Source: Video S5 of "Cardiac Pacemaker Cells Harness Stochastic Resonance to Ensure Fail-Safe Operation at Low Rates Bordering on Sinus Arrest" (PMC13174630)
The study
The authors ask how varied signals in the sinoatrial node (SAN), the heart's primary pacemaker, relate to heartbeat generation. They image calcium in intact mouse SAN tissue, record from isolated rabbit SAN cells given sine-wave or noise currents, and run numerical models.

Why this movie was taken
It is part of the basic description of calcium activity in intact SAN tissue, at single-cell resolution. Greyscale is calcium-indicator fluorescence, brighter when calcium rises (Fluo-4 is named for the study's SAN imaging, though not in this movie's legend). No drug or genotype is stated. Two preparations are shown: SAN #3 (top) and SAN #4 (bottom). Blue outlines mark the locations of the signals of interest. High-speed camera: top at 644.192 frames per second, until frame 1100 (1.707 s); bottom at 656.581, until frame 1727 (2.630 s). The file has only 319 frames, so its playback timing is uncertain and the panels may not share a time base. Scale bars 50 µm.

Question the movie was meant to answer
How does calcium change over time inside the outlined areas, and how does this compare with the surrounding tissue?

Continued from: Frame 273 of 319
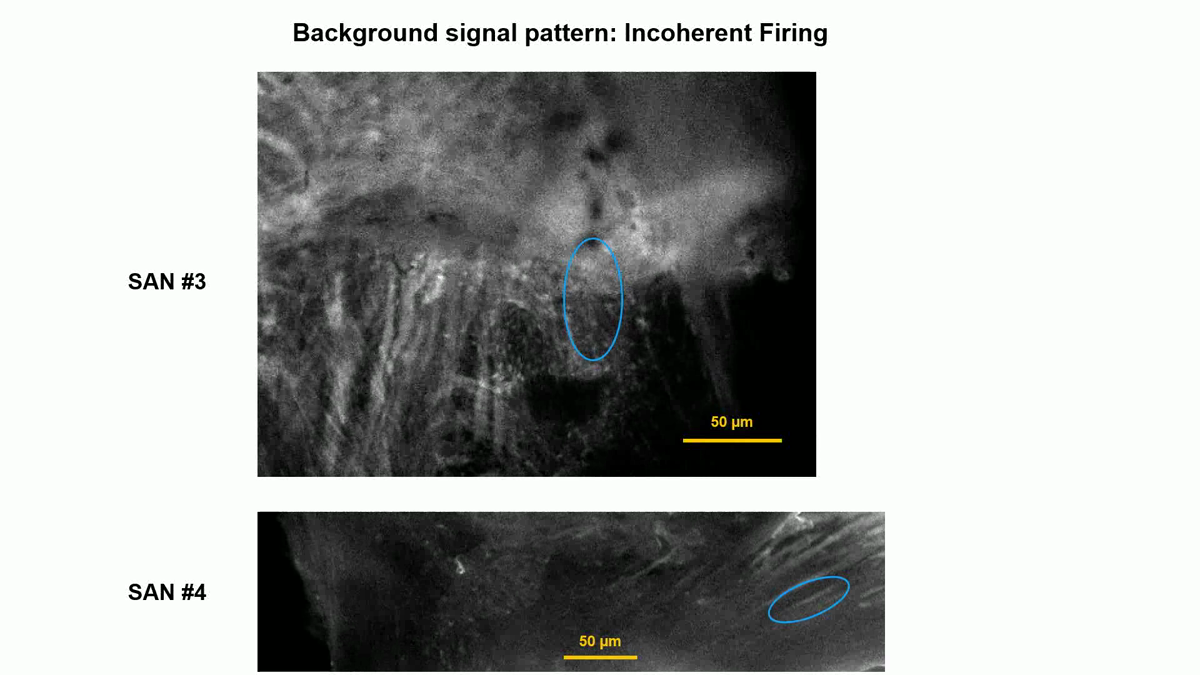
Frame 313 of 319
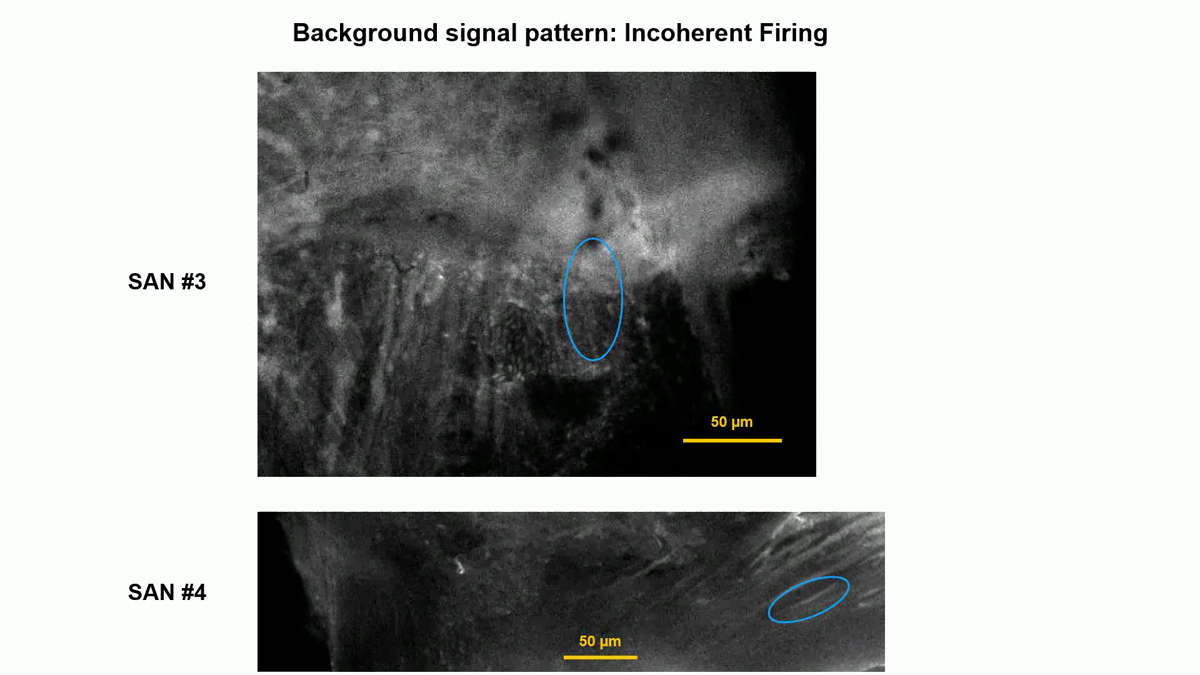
The SAN #4 far-border tissue fires its fifth transient. It rises abruptly from rest near frame 290, peaks about seven frames later with the same size as the earlier beats, and is more than halfway back to rest by the end. The spacing from the fourth is again about 70 frames (roughly 575 ms if the file spans the recording), so action potentials probably trigger release in this network at a steady rhythm. The outlined SAN #4 cell brightens by only a few percent alongside its surroundings. It has fired strongly once across five border beats, between the second and third.

The SAN #3 panel still replays its opening, here the decay after the first transient. The slender cell's silence is therefore the same stretch already seen, and it does not weaken every-other-beat block or any other explanation.

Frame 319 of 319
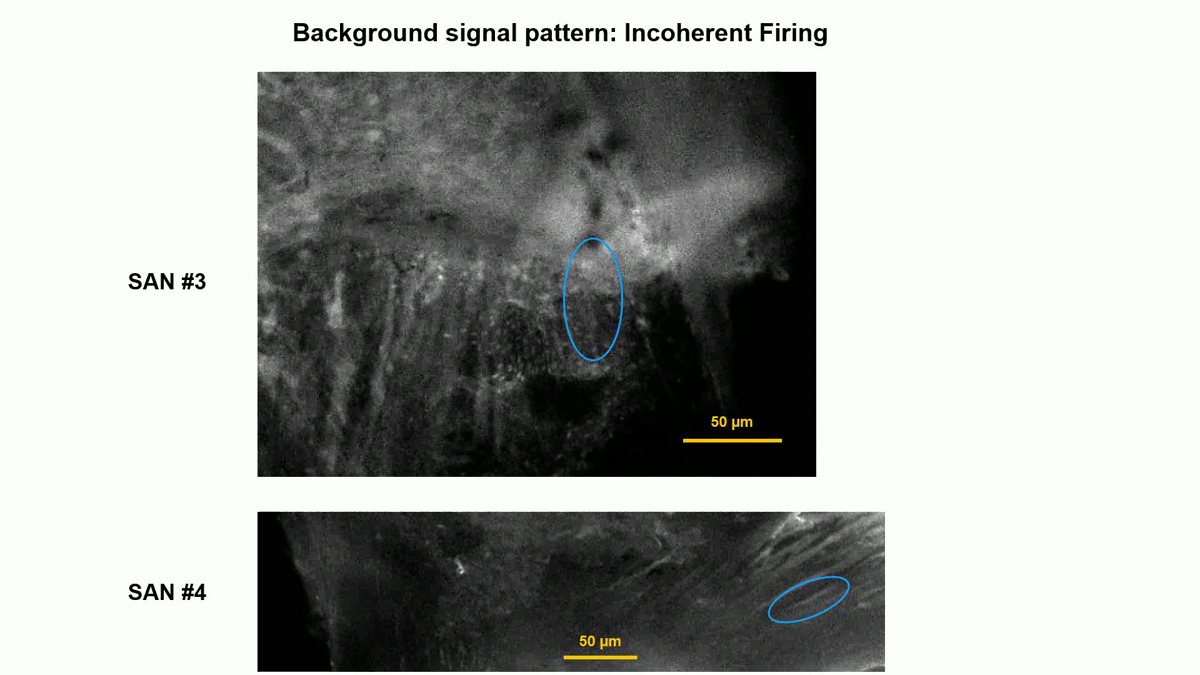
The SAN #4 panel returns to its first frame here, having played to its end at the frame before, so the sudden dimming of the still-relaxing border tissue is a restart and not clearance. The SAN #3 panel ends in its replay, in the resting interval before the second beat, so its quiet reveals nothing about when a later beat would come.

Overall, SAN #3 supplies three regular network beats and SAN #4 five. In each, the outlined cell fires strongly once, between two network beats: the slender SAN #3 cell briefly after the second beat, and the SAN #4 cell for much longer between the second and third. Both otherwise rise no more than their surroundings at each beat. The SAN #3 flank cell adds a third pattern, a larger and prolonged response to one beat. This is clear imperfect synchrony at the level of single cells. Calcium alone, with one event per outlined cell, cannot separate intermittent conduction failure, independent pacemaking and release without an action potential, although the uniform rise of the slender cell favours an action potential.

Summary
Sinoatrial pacemaker cells couple membrane currents to ryanodine-receptor calcium release. Action potentials spread through gap junctions, trigger cell-wide calcium transients, and SERCA and sodium-calcium exchange then clear the calcium. In SAN #3, the long parallel cells and curved bundles fire three shared transients, beginning near frames 10, 91 and 172. Each rises within a few frames and takes about 11 to 13 frames to fall by half. The spacing of about 81 frames is roughly 580 ms if one pass of the file spans the 1.707 s recording. From frame 239 this panel replays its opening, so the apparent fourth transient near frame 247 is the first one shown again.

Thin oblique cells crossing the SAN #3 outline brighten weakly with every beat, in the same places each time. One slender cell between them fires alone: it begins about 22 frames after the second tissue onset (roughly 160 ms), peaks near frame 124 and fades by about 150. It gives no such response to the first or third beat.

SAN #4 also has a beating network. Its far-border tissue fires five abrupt transients, beginning near frames 13, 82, 152, 220 and 290, each raising its signal by about 70%. The outlined cell, far from that border, fires strongly once. It starts near frame 115, holds a plateau until about 150 and is back near rest by about 180.

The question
The movie answers this well for timing. In both preparations, calcium in the surrounding network rises and falls at a steady interval, while the outlined cell rises strongly once, between network beats (frames 112–144). The SAN #3 slender cell then stays silent to the end of its recording at frame 238, and the SAN #4 cell stays silent through the fourth and fifth border beats. At the network beats themselves, each outlined cell changes no more than its surroundings, by a few percent to about 15%.

The two events differ in shape. The SAN #3 event lasts about as long as the neighbours' transients, whereas the SAN #4 event stays above half for about 43 frames against about 17 in the border tissue. This supports incoherent firing of single cells within a regular network. One event per outlined cell cannot establish an independent rhythm, and calcium alone cannot prove that an action potential occurred. In other high-resolution work on intact SAN, cells likewise fire at different rates and rhythms or stay non-firing beside active neighbours [PMC9780451].

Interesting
1. The slender SAN #3 cell responds after one of three tissue beats. Its visible length of about 30 µm rises within some two frames, far faster than the roughly 100 µm/s typical of a calcium wave in cardiac cells [PMC5932313], so a late action potential is more likely than a wave. I am confident of the event; whether conduction failed intermittently or the cell has its own slow rhythm is open. Longer recordings with simultaneous voltage imaging, plus pacing of the surrounding tissue, would separate these.

2. A brightly loaded cell on the far flank of the SAN #3 long cells, outside the outline, responds to the third beat with a larger transient that is still clearing at frame 238, when its neighbours are at rest. It responded like its neighbours to the first two beats. Extra release or slowed clearance in that cell is my guess. Calibrated calcium imaging over many beats, with SERCA partly inhibited, would test it.

3. The SAN #4 outlined cell starts to clear its long plateau just as the third border beat begins. This may be coincidence, or the cell may be weakly coupled and reset by the network; confidence is low. Repeated events aligned to the border beat would show whether the end of the plateau is time-locked.

